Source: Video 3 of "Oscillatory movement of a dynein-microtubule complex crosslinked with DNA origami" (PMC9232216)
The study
The authors build a minimal in vitro model of part of a cilium from purified parts: taxol-stabilised microtubules of porcine brain tubulin, outer-arm dynein extracted from Chlamydomonas flagella, which crossbridges microtubules in two opposite orientations, and DNA origami rods that link neighbouring microtubules through flexible linkers and immotile mutant kinesin heads. They test how this system moves when ATP is supplied.

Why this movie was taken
Most complexes stick to the glass along their whole length, so the authors looked for ones held only partially. Here no beads are used, and the end at the bottom of the image seemed to be attached to the glass. Fluorescence microscopy, single panel; the bright line is rhodamine-labelled microtubules, while dynein and DNA rods are not labelled. Caged ATP in the solution is released by 50 ms UV flashes; the caption lists frames 5, 15 and 25 (the figure legend also lists 35, 45 and 55). Recorded at 100 ms per frame; the printed clock runs from 1 to 11 s. Scale bar 2 µm.

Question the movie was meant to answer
Does the shape or position of a partially held complex change after ATP release, and if so where and how over time?

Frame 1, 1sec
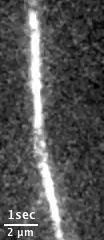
The complex is a stripped-down piece of cilium: a few taxol-stabilised microtubules crossbridged by outer-arm dynein and tied together by DNA origami rods. Each dynein anchors its tail on one microtubule and walks its stalk toward the minus end of the neighbour. Because dyneins here sit in two opposite orientations, the two teams should push the same pair in opposing directions. In an axoneme, links and basal anchoring restrain sliding and turn it into bending; the rods, held by immotile kinesin heads, stand in for such links. The test is whether a brief pulse of ATP, with one end held, lets the dyneins bend or shift the complex, and whether it recovers as ATP runs down.

At this first time point the bundle is extended, with two nearly straight stretches meeting at a shallow angle of roughly 10°. Without ATP, dynein binds microtubules tightly in rigor, so the bundle is probably locked, though a single frame cannot show that it is still. Rhodamine is much weaker at the junction, which probably means fewer overlapping microtubules there, or a stretch lifted out of focus; if thinner, it would be a more flexible place. Attachment of the lower end is the authors' inference, and dynein and rods are unseen.

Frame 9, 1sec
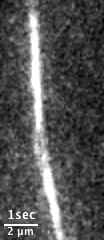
The dyneins are still waiting for ATP, so this is the resting state: at 100 ms per recording only the fourth image has been reached, and the first listed UV flash, at the fifth, has not yet come. The complex keeps its form, two nearly straight bundles joined at a weak hinge, and the angle between them varies only within about 9–11°. That quiet fits microtubules locked by rigor dyneins, held by the glass, or both. It also shows how small the ordinary jitter is, although 0.3 s is a short control. The hinge-side end of the lower bundle seems to shift by roughly 0.2–0.3 µm, but with no ATP released this is more likely flicker of a weak signal than dynein-driven sliding.

The hinge is more informative. Rhodamine there resolves, on and off, into two faint strands up to about 0.5 µm apart. That favours the earlier idea of fewer, locally separated microtubules over simple defocus. Strands this far apart are beyond dynein's reach, so motors probably cannot crossbridge them there, leaving a compliant link between two stiffer bundles.

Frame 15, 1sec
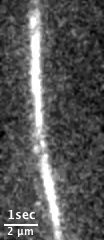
The first ATP release falls in this interval, and the dyneins have not yet answered it. The whole field brightens for a single recording, the fifth, which matches the first listed UV flash, and this image is the very next recording. The complex's two stretches keep their shallow angle of about 10°, the same as before the flash. Dyneins have therefore had about 0.1 s or less with ATP, too short a time to say whether the release was enough to free them from rigor, whether the two opposed teams cancel, or whether the glass holds the bundle.

The lower bundle's bright region now reaches roughly 0.6–1 µm closer to the upper one. Dynein sliding could cover such a distance in well under a second, but the rhodamine at this junction flickers and the change spans the flash, so this is not secure evidence of sliding. The lower bundle shows no sideways displacement beyond about 0.1 µm, as expected if its far end is attached.

At the hinge, rhodamine still separates into two spots roughly 0.4–0.6 µm apart, so the strands there probably remain uncrossbridged and compliant.

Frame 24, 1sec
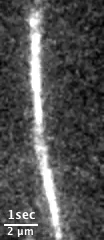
The dyneins still produce no visible stroke in the first 0.4 s after the first ATP release: the two stretches stay nearly straight, meeting at about 9–11°, and sideways displacement is about 0.1 µm or less. If anything the complex is as quiet as before the flash. At 100 ms per recording the second listed flash has not yet come, so this is the response to a single release. Most dyneins may remain in rigor, or opposing forces and attachment to the glass may be holding the bundle.

The apparent extension of the lower bundle's brightest region toward its neighbour has reversed. Its edge retreats while fainter rhodamine continues beyond it, so the earlier advance now looks like fluctuating intensity along microtubules already there, not dynein sliding.

The hinge is now bridged by a more continuous, broad signal, up to about 0.6–0.7 µm wide, narrowing into the lower bundle. This fits a few loosely splayed microtubules linking the stretches, but it does not show that dynein has pulled them together or apart.

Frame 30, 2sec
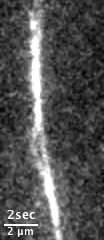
The microtubules linking the two bundles now stand apart as an elongated loop, the clearest change so far, but the complex as a whole has not swung: its angle is still about 10°. Two faint rhodamine strands leave the upper bundle and rejoin at the lower one, roughly 2 µm farther on. They are up to about 0.6 µm apart, and one bows outward. This supports the earlier picture of splayed microtubules crossbridged only at either end, well beyond dynein's reach in between.

At 100 ms per recording this comes about 0.6 s after the first ATP release and before the second listed one, so any dynein work here would draw on the first pulse alone. If dyneins in the flanking bundles push one strand lengthwise, it would be compressed and buckle outward, which is my favoured guess. Thermal motion of loose filaments, or strands coming into focus, would look similar, and patchier separations of much the same width appeared before ATP was released. The lower bundle stays put, consistent with attachment.

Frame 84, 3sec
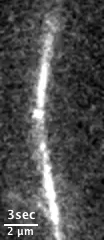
The complex now bends, its first clear large movement, probably because one dynein team outpulls the other and the links and anchoring turn sliding into bending. The angle rises from about 10° to about 23° within 0.3 s. The swing starts about 0.7 s after the first ATP release and before the second, so flash 15 cannot have triggered it. A further swing 0.4 s after flash 15 reaches about 27°, with the free end about 1.4 µm from its resting line. The free bundle then wavers between about 15° and 28°, one peak coinciding with flash 25, and ends near 17° without regaining its original 10°. The lower bundle stays put within about 0.1 µm, supporting attachment there.

Bending concentrates at the hinge. Its loop, which opened just before the first swing, widens to about 0.7–0.9 µm as the bend grows, as if extra length were fed into the outer strand. Rhodamine forks at the free end during the swings, so microtubules there probably splay.

Brownian swinging alone seems less likely after the earlier stillness. However, ATP could also have released dyneins that stuck the upper bundle to the glass, leaving it to swing on a compliant hinge.

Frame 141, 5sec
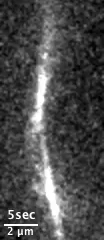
The complex bends repeatedly and can nearly straighten in between, so the change is reversible. Early on the free bundle returns to about 13°, close to its resting 10°, and its hinge strands merge into one line. Within 0.3 s it bends again to 25–28° around flash 35. After several smaller changes it makes the largest swing so far, to about 35°: its outer part moves about 1.4 µm in 0.1 s and lies about 2 µm from the resting line. About 0.1 s later it is already back near 20°, and it reaches about 15–16° by 0.3 s, before bending again to about 22°. The lower bundle again stays put.

The hinge strand bows outward on the convex side when the bend is larger and closes against its partner when the complex straightens. That coupling favours sliding that feeds extra length into the outer strand over unrelated thermal flicker, although simple geometry of a bent loop could contribute. Rods or remaining crossbridges probably store the strain, and elastic recoil drives the fast return once dyneins let go.

The flash-45 brightening comes just after the largest bend, which therefore came about 0.9 s after flash 35, perhaps when the balance between opposed dynein teams tipped. The 25–28° bend at flash 35 itself shows no fixed delay after a release.

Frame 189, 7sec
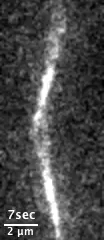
The complex now stays bent with little swinging: its angle holds within about 18–25° and varies by about 2° around 21–22°, less than half its earlier variation. The transient straightenings have stopped, as have the large swings. A whole-field brightening that fits flash 55 is followed by no large swing, so a fresh ATP release does not by itself produce a stroke. Opposed dynein teams may be near balance, some sliding may be locked in by crossbridges or reseated rods, or the released ATP may now be insufficient; with neither ATP nor dynein seen, the movie cannot choose.

Toward the end, the free bundle bends briefly to about 24°, partly relaxes, then bends again to about 25–26°, smaller than the earlier peaks. The lower bundle stays put, so the hinge remains the bending site. Its strands lie close at about 20° and separate slightly in both late bends, weakly supporting the link with sliding. Rhodamine at the free end is patchy and diffuse in the last bend, having been compact just before; this could be splaying microtubules or motion blur.

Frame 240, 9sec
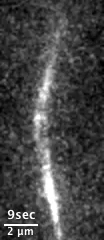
The complex makes its largest bend so far. After the free bundle straightens to about 17–18°, it swings over 0.3 s to about 38°, its free end about 2.4 µm from the resting line, and returns to about 26° within 0.1 s. The lower bundle again stays put. This happens at clock 8 s, about 0.7 s after a whole-field brightening that matches the listed flashes in strength and 1 s spacing. It is probably a further UV flash, so dyneins need not be running on leftover ATP. Another such brightening follows, and 0.1 s after it comes a second bend to about 29°. The bundle then wavers at 21–25°.

One dynein team probably outpulled the other in these bursts, though thermal motion of a compliant hinge may contribute to the smaller swings. The hinge strands generally stand farther apart when the bend is larger, which supports the coupling between separation and bending.

From the large stroke onward, rhodamine in the free bundle is about a quarter dimmer and its bright part much shorter, while the lower bundle keeps its brightness. Uniform bleaching would not explain this; tilting out of focus, motion blur or loosening microtubules could.

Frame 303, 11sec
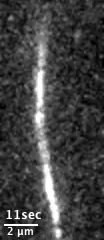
The complex gives up much of its persistent bend and ends fairly straight, at about 14° between free and lower bundles, still a little above its starting 10°. The recovery is gradual: the angle declines from about 25° to about 15° over roughly 0.8 s, in steps of only a few degrees, unlike the earlier 0.1 s recoils. The outer part of the free bundle moves about 0.9 µm overall. The angle then stays within about 14–19°. The lower bundle stays put, so the hinge still does the bending.

No large stroke recurs. Probably dyneins holding the bend let go little by little and strained links or microtubules relax, though a gentle pull by the opposed dynein team would look similar. Two more whole-field brightenings come about a second apart, weaker and spread over two recordings each. The straightening continues through the first and for about 0.4 s after it, and the second is accompanied by a rise of only 2–3°. Weaker flashes might release less ATP, but that is a guess.

Complete, lasting retention of sliding now looks unlikely, since most of the bend is lost. Rhodamine in the free bundle recovers part of its brightness and length but not its original level, so defocus or blur explains some of the earlier dimming and rearranged microtubules may explain the rest. The hinge strands lie closer together.

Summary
Outer-arm dyneins, in two opposed orientations, crossbridge microtubules that DNA rods tie together; a local force imbalance can turn sliding into bending. Before the first ATP release and for 0.6 s after it, the complex stayed nearly straight (9–11°). The strands at its weak hinge then stood apart as a loop, and about 0.1 s later the free upper bundle began to swing about that hinge, reaching about 23° within 0.3 s and 27° soon after, while the lower bundle stayed put. It wavered between about 13° and 28°, with larger bends to about 35° at clock 5 s and 38° at clock 8 s, separated by a quieter bent spell near 21°. It straightened gradually to about 14° by 11 s. The fastest large returns took about 0.1 s.

The first swing began about 0.7 s after flash 5 and before flash 15. Whole-field brightenings recur about every second to the end, so unlisted flashes probably kept renewing ATP.

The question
The movie answers clearly that shape and position change, but only partly that ATP-driven dynein causes this. The free bundle swings about the hinge, carrying its free end up to about 2.4 µm from the resting line, while the lower bundle moves by about 0.1 µm or less, as expected if it is attached. Frames at 1, 3, 7 and 11 s show the straight start, persistent bending and incomplete recovery. Motion is repeated but irregular: the angle loses memory of itself within about 0.2 s, with no steady beat.

Stillness before the first swing favours dynein, but only 0.4 s was recorded before ATP. In the companion bead-held movie the free end already jitters before release and varies about three times more afterwards, which agrees. Without a no-dynein control, ATP might simply have freed the upper bundle from the glass, or loosened the hinge, and let it swing thermally. Published stiffness of taxol microtubules spans two orders of magnitude (PMC8287809), too wide a range to exclude that.

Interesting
1. The complex bends only toward the side of its initial angle; once it has swung, it never gets straighter than about 13°. One dynein team may dominate, or hinge geometry may bias bending. Confidence is high for the observation, low for the cause. Polarity-marked microtubules and dynein-orientation mapping by electron microscopy could test it.

2. Bends are not locked to the flashes. The first swing and the two largest bends peak 0.7–0.9 s after the preceding brightening, but bends of 25–29° come at many other delays and no delay is favoured overall. Release may permit motion while the balance between dynein teams, or chance, sets its timing. Confidence is moderate, because bends are few. Single flashes, varied intervals and an ATP reporter would help.

3. The free bundle's bright stretch shortens from about 7 to 4 µm or less after the largest stroke and recovers only partly, to about 5–6 µm, while the lower bundle keeps most of its brightness. A bright spot also persists at its hinge-side end from 3 s. Microtubules may have slid, splayed or tilted out of focus. Confidence is moderate for the change, low for the mechanism. Sparse microtubule labelling with three-dimensional imaging could distinguish these.

